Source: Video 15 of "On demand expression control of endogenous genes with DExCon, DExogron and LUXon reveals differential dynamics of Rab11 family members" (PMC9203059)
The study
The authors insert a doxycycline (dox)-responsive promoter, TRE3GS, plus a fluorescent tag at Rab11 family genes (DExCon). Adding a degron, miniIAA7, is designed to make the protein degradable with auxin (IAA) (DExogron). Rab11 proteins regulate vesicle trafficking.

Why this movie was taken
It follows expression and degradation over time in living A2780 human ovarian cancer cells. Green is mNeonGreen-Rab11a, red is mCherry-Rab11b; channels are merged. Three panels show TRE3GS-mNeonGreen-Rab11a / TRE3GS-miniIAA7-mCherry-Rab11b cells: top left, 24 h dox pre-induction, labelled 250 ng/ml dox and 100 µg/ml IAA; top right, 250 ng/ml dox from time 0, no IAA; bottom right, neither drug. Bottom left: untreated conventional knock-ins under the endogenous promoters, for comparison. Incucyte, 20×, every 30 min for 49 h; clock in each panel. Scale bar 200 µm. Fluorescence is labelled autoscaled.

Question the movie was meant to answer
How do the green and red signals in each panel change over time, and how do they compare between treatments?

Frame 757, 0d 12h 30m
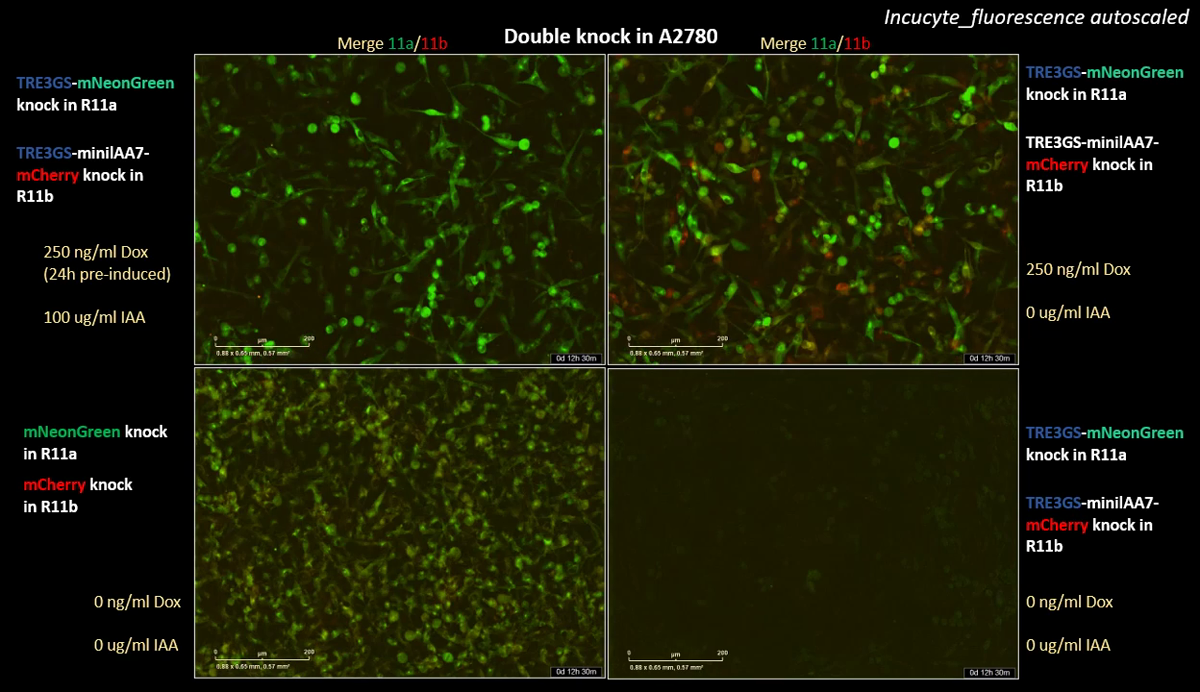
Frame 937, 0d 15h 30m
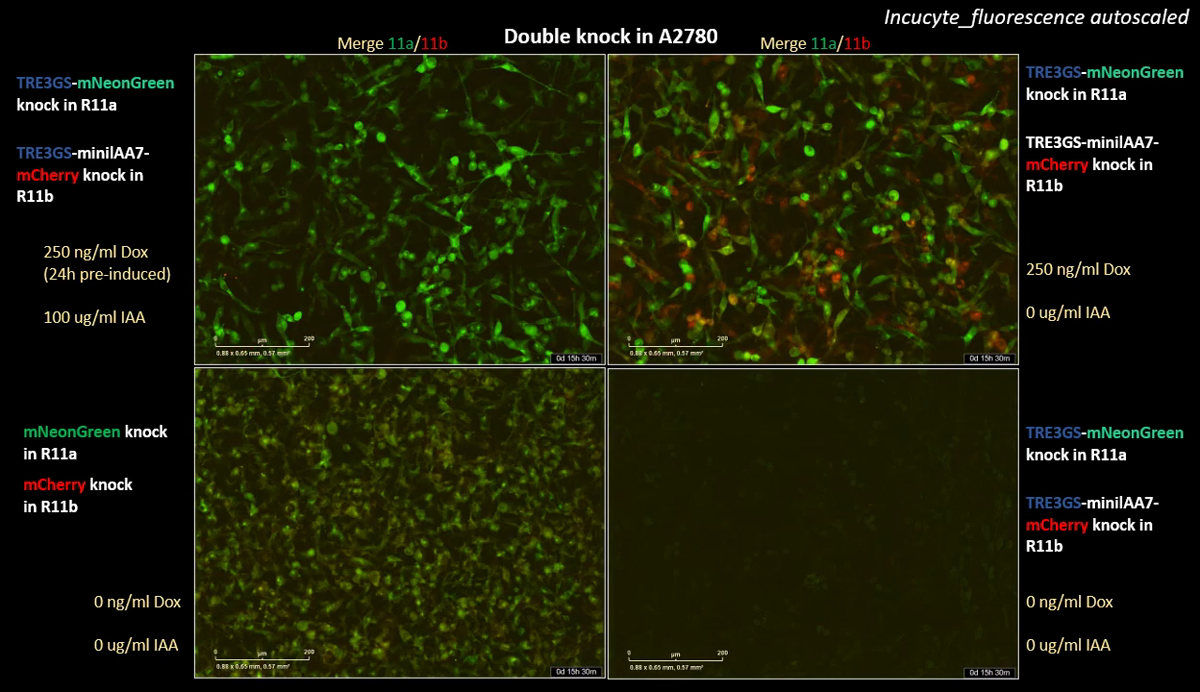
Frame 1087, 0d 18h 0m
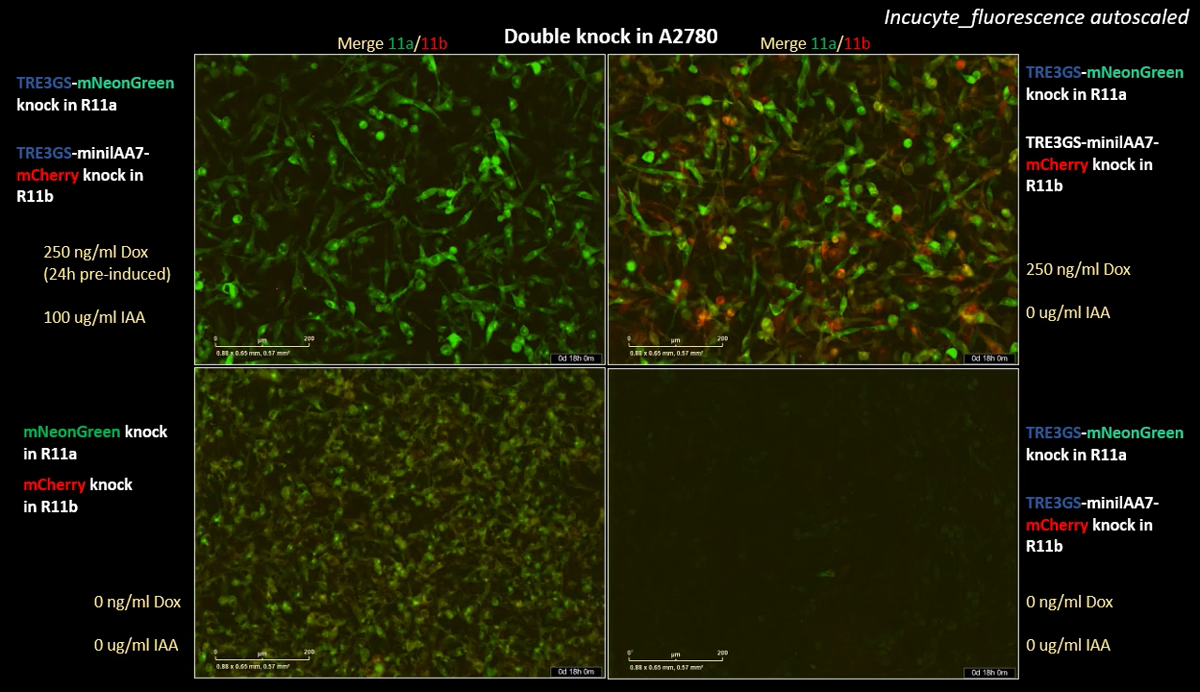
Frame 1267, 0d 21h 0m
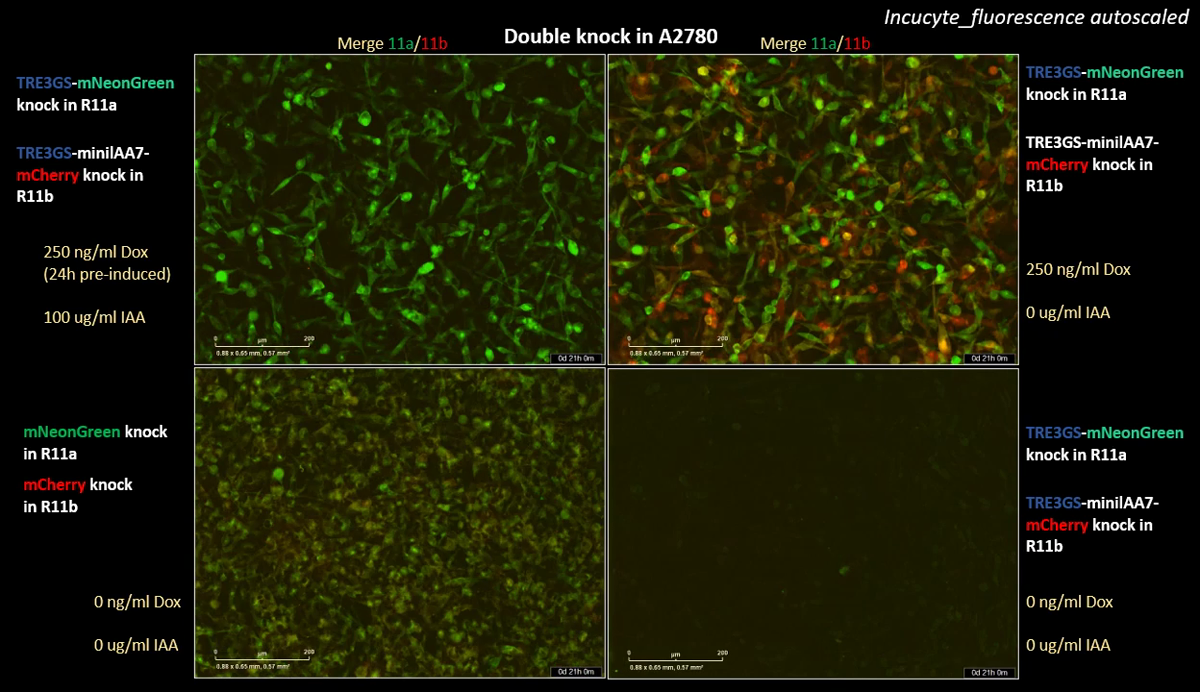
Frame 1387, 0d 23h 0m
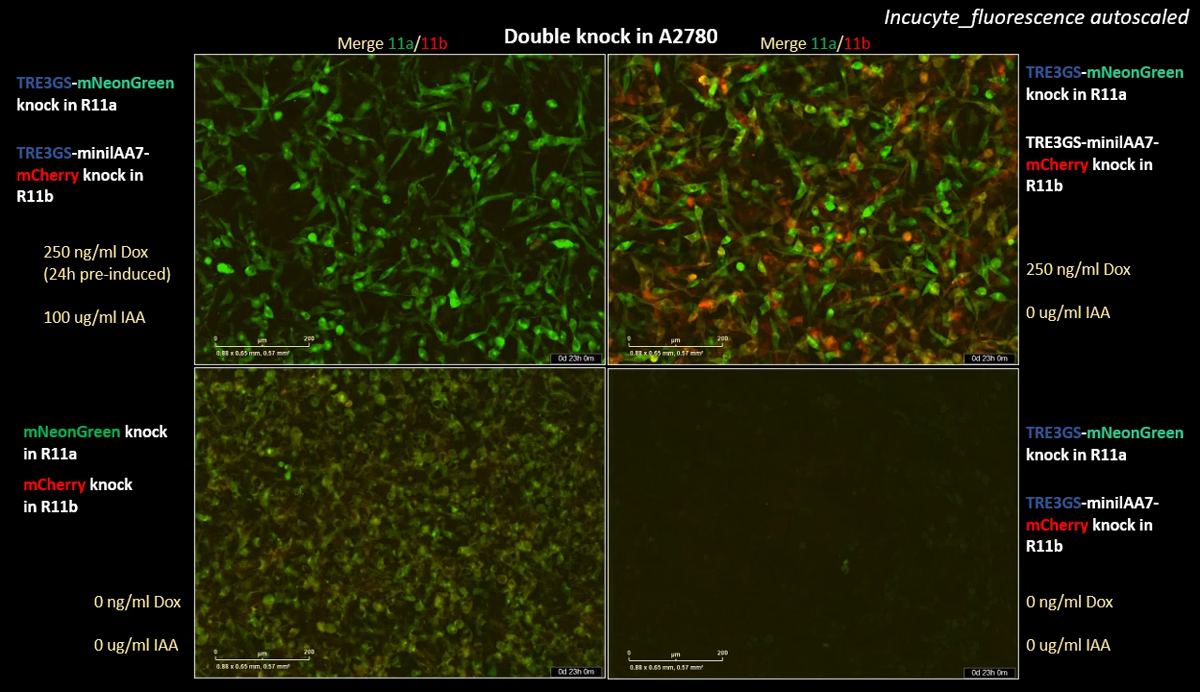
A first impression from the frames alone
Rab11a total follows time on the plate rather than time on dox. Seen: under auxin, field Rab11a roughly doubles between about 12.5 and 25 h on the clock, then levels. In dox-only cells it levels at about 26 h and later slips. Inference: the auxin cells had 24 h of earlier dox, so their rise falls at about 37-49 h of induction, when Rab11a in the dox-only cells is flat or falling. If promoter kinetics alone set the level, the cultures should match by induction age. They plateau at nearly the same clock time instead. Shared plate conditions (growth, fresh medium or dox, crowding) could explain this, or Rab11a may be stabilised or raised when Rab11b is removed. The second option would be paralogue compensation under a promoter that bypasses native transcriptional feedback.

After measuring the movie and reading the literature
Rab11a rise under auxin mostly reflects cell cover
In the one auxin-treated field shown, the Rab11a glow rises about 1.7-fold between 12 and 26 hours mainly because cells cover more of the picture, and the paper's own confluence-corrected curves show Rab11a staying roughly level with or without auxin.

The first reader saw Rab11a in the auxin-treated field rise between about 12 and 25 h and level at nearly the same clock time as in cells newly given dox. This is in the pixels, in one field per condition. The auxin field gains 1.73-fold from 12 to 26 h (6 of 6 tiles) and then holds; the dox-only field gains 1.92-fold and later slips. They reach 95% of maximum at 23.5 and 25.0 h.

What cannot be tested comes first. The movie has no brightfield or nuclear count, and in the two bright panels the brightest pixels stay pinned while the rest changes, consistent with frame-by-frame autoscaling. Per-cell Rab11a is therefore not measurable here.

What is seen is mostly more covered area. In the auxin field green area grows 1.58- to 1.90-fold, depending on threshold, and mean green within it 0.99- to 1.11-fold; dox-only behaves alike. Coverage levels at 23-24.5 h in 3 of 3 measurable panels. Two results go against a pure area account. Two of six auxin tiles also gain mean intensity (x1.41 and x1.30 at the lowest threshold, shrinking to x1.09 at the highest). And the drug-free panel gains only x1.08-1.23 in area in this window, most of its growth being earlier, so why the auxin field fills late is unexplained.

The paper supplies the missing control. Figure 6-supplement 1G plots fluorescence per confluence for these tagged genes, including pre-induced cells kept on dox without auxin. Rab11a is roughly level for 22 h in both arms; the auxin arm is higher at about 4-9 h, the no-auxin arm slightly higher later. Flow cytometry changes little over 24 h, although the auxin peaks look by eye a touch to the right. Compensation is disfavoured as the main cause; a modest or late effect is not excluded, because curves are scaled to their own maxima and end near 22 h.

One part of the reader's idea survives, for the partner label. mCherry-Rab11b in pre-induced cells keeps climbing even per confluence, in 3 of 3 plots seen, with or without auxin, and in the one testable further movie, Video 17. The text reports unusually stable mCherry fluorescence; slow accumulation of this label is the simplest reading, but untested.

Conclusion: the observation is real in this movie and its likely cause is ordinary. The growth/crowding option is the better supported; the compensation option is not shown.

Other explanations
1. Rab11a compensates for Rab11b loss (about 7% as main cause). For: the rise follows mCherry loss; slight rightward FACS peaks by eye; 2 of 6 tiles gain mean. Against: pre-induced dox without auxin is at least as high after 12 h in Fig 6-supp 1G, though the auxin curve is higher at about 4-9 h; the dox-only field rises as much. Not tested: Rab11a half-life or mRNA with and without auxin; auxin on cells whose Rab11b lacks a degron.
2. Promoter output per cell follows plate time through fresh dox, medium or density (about 8% as main cause for Rab11a). For: mCherry-Rab11b in pre-induced cells keeps rising on the clock in 3 of 3 plots seen: Fig 6L, 6-supp 1G without auxin, 6-supp 4C with auxin, where both cultures level near 40 h. Against for Rab11a: its normalised curves are nearly flat. For mCherry, slow maturation plus long-lived signal (stability stated in the text) is simpler but untested here.
3. Display scaling alone creates the rise (about 3%). Pinned brightest pixels would rather compress it, and cells visibly fill the field.
4. The late dox-only slip: total x0.85, area x0.94, mean x0.91; cause not resolved, with clumping and gaps visible.

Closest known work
Nearest paper opened: PMC9203059 (the source). Same: tags, promoter, drugs, pre-induction. Different: its curves are corrected for confluence, which the movie is not, and the Rab11a rise largely disappears. Left as new: only the split of this movie's field total into area and intensity, which is a technical point. It was the only paper opened. Abstract openings only, not opened: PMC12003269 (Rab11b knockout gut; no Rab11a level change in the part shown), PMC13289146 (Rab11A/B depletion in influenza; no compensation data in the part shown), PMC10494183 (Tet-On uniformity and rtTA). Four searches returned no report of Rab11a stabilisation on acute Rab11b removal; that is a limited search.

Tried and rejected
Mean intensity in the mask as sole proof: rejected, brightest pixels appear pinned frame by frame. The frame-to-frame gain correlation was not decisive (TL 0.07, TR -0.04, BL 0.39). Spot counts: only a rough cell count, since they include rounded cells and clumps; in the untreated panel they fall (308 to 239) while area rises, so they fail as a count in dense cells. Untreated growth as full explanation of timing: not supported, its growth is mostly before 12 h. Compensation as main cause: disfavoured by the pre-induced dox-only control, not excluded.

